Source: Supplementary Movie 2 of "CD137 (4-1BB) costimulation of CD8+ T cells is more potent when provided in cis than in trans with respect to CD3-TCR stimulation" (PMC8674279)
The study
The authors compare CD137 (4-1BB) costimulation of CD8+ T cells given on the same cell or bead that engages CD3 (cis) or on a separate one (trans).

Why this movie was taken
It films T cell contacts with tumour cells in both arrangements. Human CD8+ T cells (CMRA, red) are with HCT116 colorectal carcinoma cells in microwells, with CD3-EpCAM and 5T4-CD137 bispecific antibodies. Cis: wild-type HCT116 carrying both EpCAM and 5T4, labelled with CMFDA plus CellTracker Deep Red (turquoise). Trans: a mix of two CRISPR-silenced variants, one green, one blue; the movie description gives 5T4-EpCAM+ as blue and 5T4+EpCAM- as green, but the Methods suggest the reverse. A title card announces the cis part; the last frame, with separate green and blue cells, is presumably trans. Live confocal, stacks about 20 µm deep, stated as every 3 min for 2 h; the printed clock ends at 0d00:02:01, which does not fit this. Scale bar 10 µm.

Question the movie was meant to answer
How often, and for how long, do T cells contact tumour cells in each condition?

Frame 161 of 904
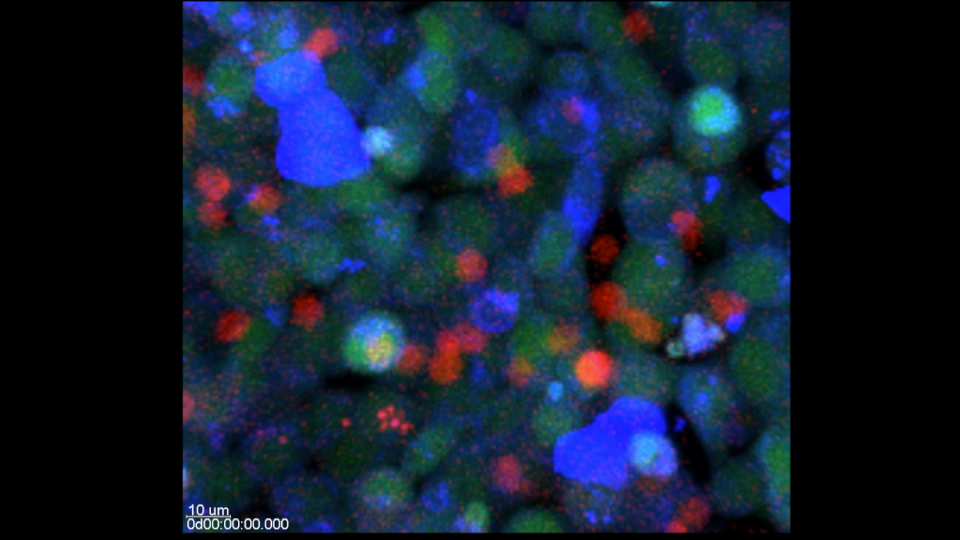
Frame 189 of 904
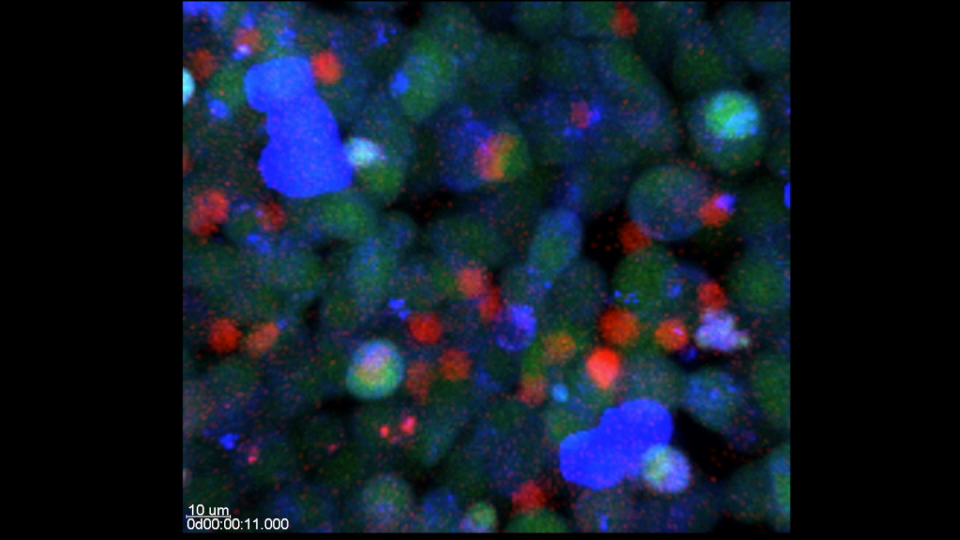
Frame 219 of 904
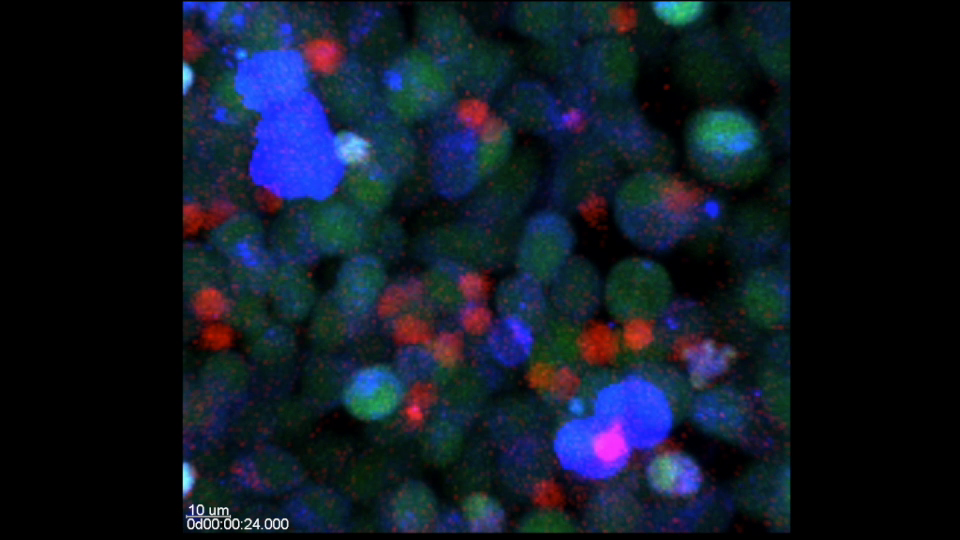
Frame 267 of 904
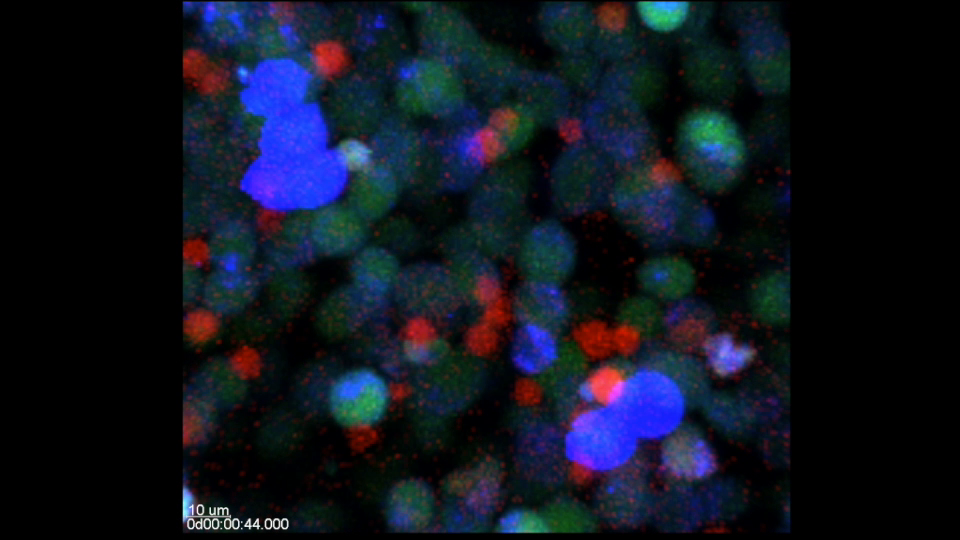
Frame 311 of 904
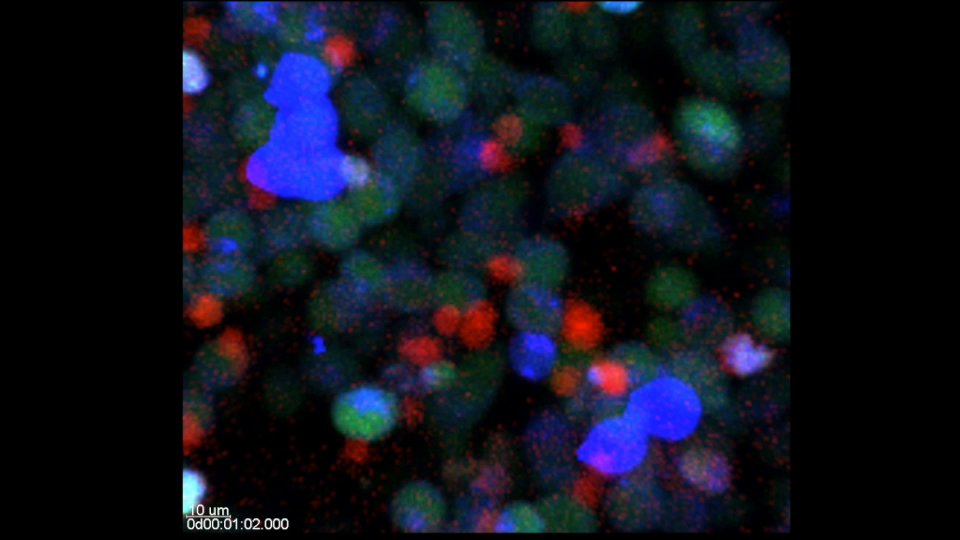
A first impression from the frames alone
The cis tumour layer opens far more than the trans layer, with cells rounding into separate bodies. The cis layer starts nearly confluent and ends with large cell-free areas (earlier estimate about a third of the field) and isolated round cells. The trans layer keeps broad cover (about a tenth cell-free). If real, cohesion or survival fell where every tumour cell carries both antigens. Possible routes are cytotoxicity, T cell products or loss of cell-cell adhesion. An imaged depth sliding off the lower cells, bleaching or a different starting density could give the same picture.

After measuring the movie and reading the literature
Tumour layer gaps may reflect shifting imaging depth
In one filmed well where every tumour cell should carry both target molecules, the tumour layer seems to break into round, separated cells, but two sudden reversible changes suggest that the lower part of the layer was partly slipping out of the recorded depth, so real cell loss is not shown.

What decides this cannot be run here: full stacks, a well without T cells, replicate fields and a death marker are not in the file. The report therefore concerns one cis and one trans field.

The first reader saw correctly. In cis the layer goes from almost closed to about two-fifths black (0.019 to 0.43), with round separate cells. A threshold scaled to the fading signal still gives 0.06 to 0.39. Trans ends near 0.075, after closing and reopening.

Whether cells left or lost cohesion is less clear. At frame 169 both tumour dyes drop together, little at the top and nearly half at the bottom, and recover at once. Of 10 T cell objects lying in the dimmed tumour, 9 keep 0.88-1.01 of their red. T cells do dim slightly (median 0.93; ordinary steps 0.99-1.03). At frame 377 a fifth of the gap area refills in one step, then reopens. Among 120 cis steps such jumps are rare. Dead cells do not return, so at least the refilled gaps still held tumour material. A shift of imaged depth, with T cells above the layer, would fit both; that cause is inferred.

Several measurements count against extending this to the whole trend. Frame 169 opened only 2 points and 377 restored only 6 of 33. The blocks that dimmed at 169 do open more later (rho -0.45 to -0.62), but initially dim blocks do so as well or better (-0.59 to -0.69), and the link shrinks to -0.24 at the end when brightness is held constant. Frame 377 does not resemble earlier frames more. At the end 10 of 25 T cell objects lie in gaps, sharp and bright, as in true holes. For real thinning by contact, gaps mostly do not open beside T cells, though the last of 7 intervals does show more there.

The paper counts contacts only. Supplementary Fig. 6a shows the same gaps without comment. Wild-type cells do activate T cells more, in bulk after longer culture. The nearest work, EpCAM BiTE killing filmed with controls over 60-72 h (PMC5538299), leaves nothing clearly new here. Focus drift is ordinary.

I put depth loss with fading as main cause at about 50%, and as a contributor at 80%. Real opening, by T cells or not, remains close behind. Practical point: tumour partners become invisible late in this cis field, so contact counts there may deserve a check.

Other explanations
1. Real thinning by T cells (killing, soluble products, lost adhesion), about 28%. For: bulk cis cultures make more IFN-gamma and granzyme B at 48 h; with CD3-EpCAM alone wild-type cells induce far more IFN-gamma than EpCAM-silenced cells (Supp. Fig. 5b); gaps survive scaled thresholds; T cells lie sharp in gaps late. Against: mostly no preference for T cell surroundings; no control; does not explain 169 or 377. 
2. Real rounding or lifting without T cells, about 17%. For: tumour cells had at least 4 h to attach; many are round from the start; trans blue cells also round late. Against: the two reversible steps. 
3. Bleaching and threshold effect alone, about 5%. For: dim blocks open most, rho -0.69. Against: scaled thresholds still give 0.39; trans fades only about a quarter; no reversal expected. 
4. Brief light or scan fault at frame 169 rather than depth shift: not excluded for that frame, as the loss is graded down the image and red falls slightly too. Against: two dyes excited by different lasers fall equally while T cells are largely spared. It would not explain 377. 
5. Different starting density: seen at the first frames, compatible with all above.

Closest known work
Nearest opened: PMC8674279 (source): same fields, cis T cells more active, no layer opening reported. 
PMC5538299 (passages opened): EpCAM BiTE and T cells, time-lapse over 60-72 h with caspase reporter and uninfected controls; same antigen route, different line, longer, with a death marker. 
PMC8771540 (passages opened): 25x live confocal, stacks every 3 min, CEA-CD3 engagers killing colon spheroids with caspase readout and controls; no cis/trans comparison. 
PMC5943362 (passages opened): notes thermal drift and uneven slides in time-lapse; 40 µm of focal drift compensated over 24 h. Shows that the proposed artefact is ordinary, not that it occurred here. 
Not opened, search listings only: PMC10216523, PMC8905292, PMC4624873, PMC8415424. 
Left as new: only an unexplained difference between one cis and one trans field; no biological finding.

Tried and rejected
Bleaching alone: scaled thresholds still show opening. Contact killing signature: not seen in most of 7 intervals, raised in the last; T cells on covered cells can bias this. Frame 169 as a specific predictor: pixel-level weak, block-level partly explained by starting brightness. Frame 377 as a return to an earlier view: image correlation with earlier frames not raised. T cell sparing as a general signature of steps: frame 641 in trans has only 4 T cell objects, one falling to 0.48, so uninformative. Late T cells blurred in gaps: not found. Contraction of bodies: no clear trend, 17 of 30 cis seeds and 8 of 13 trans seeds tracked.

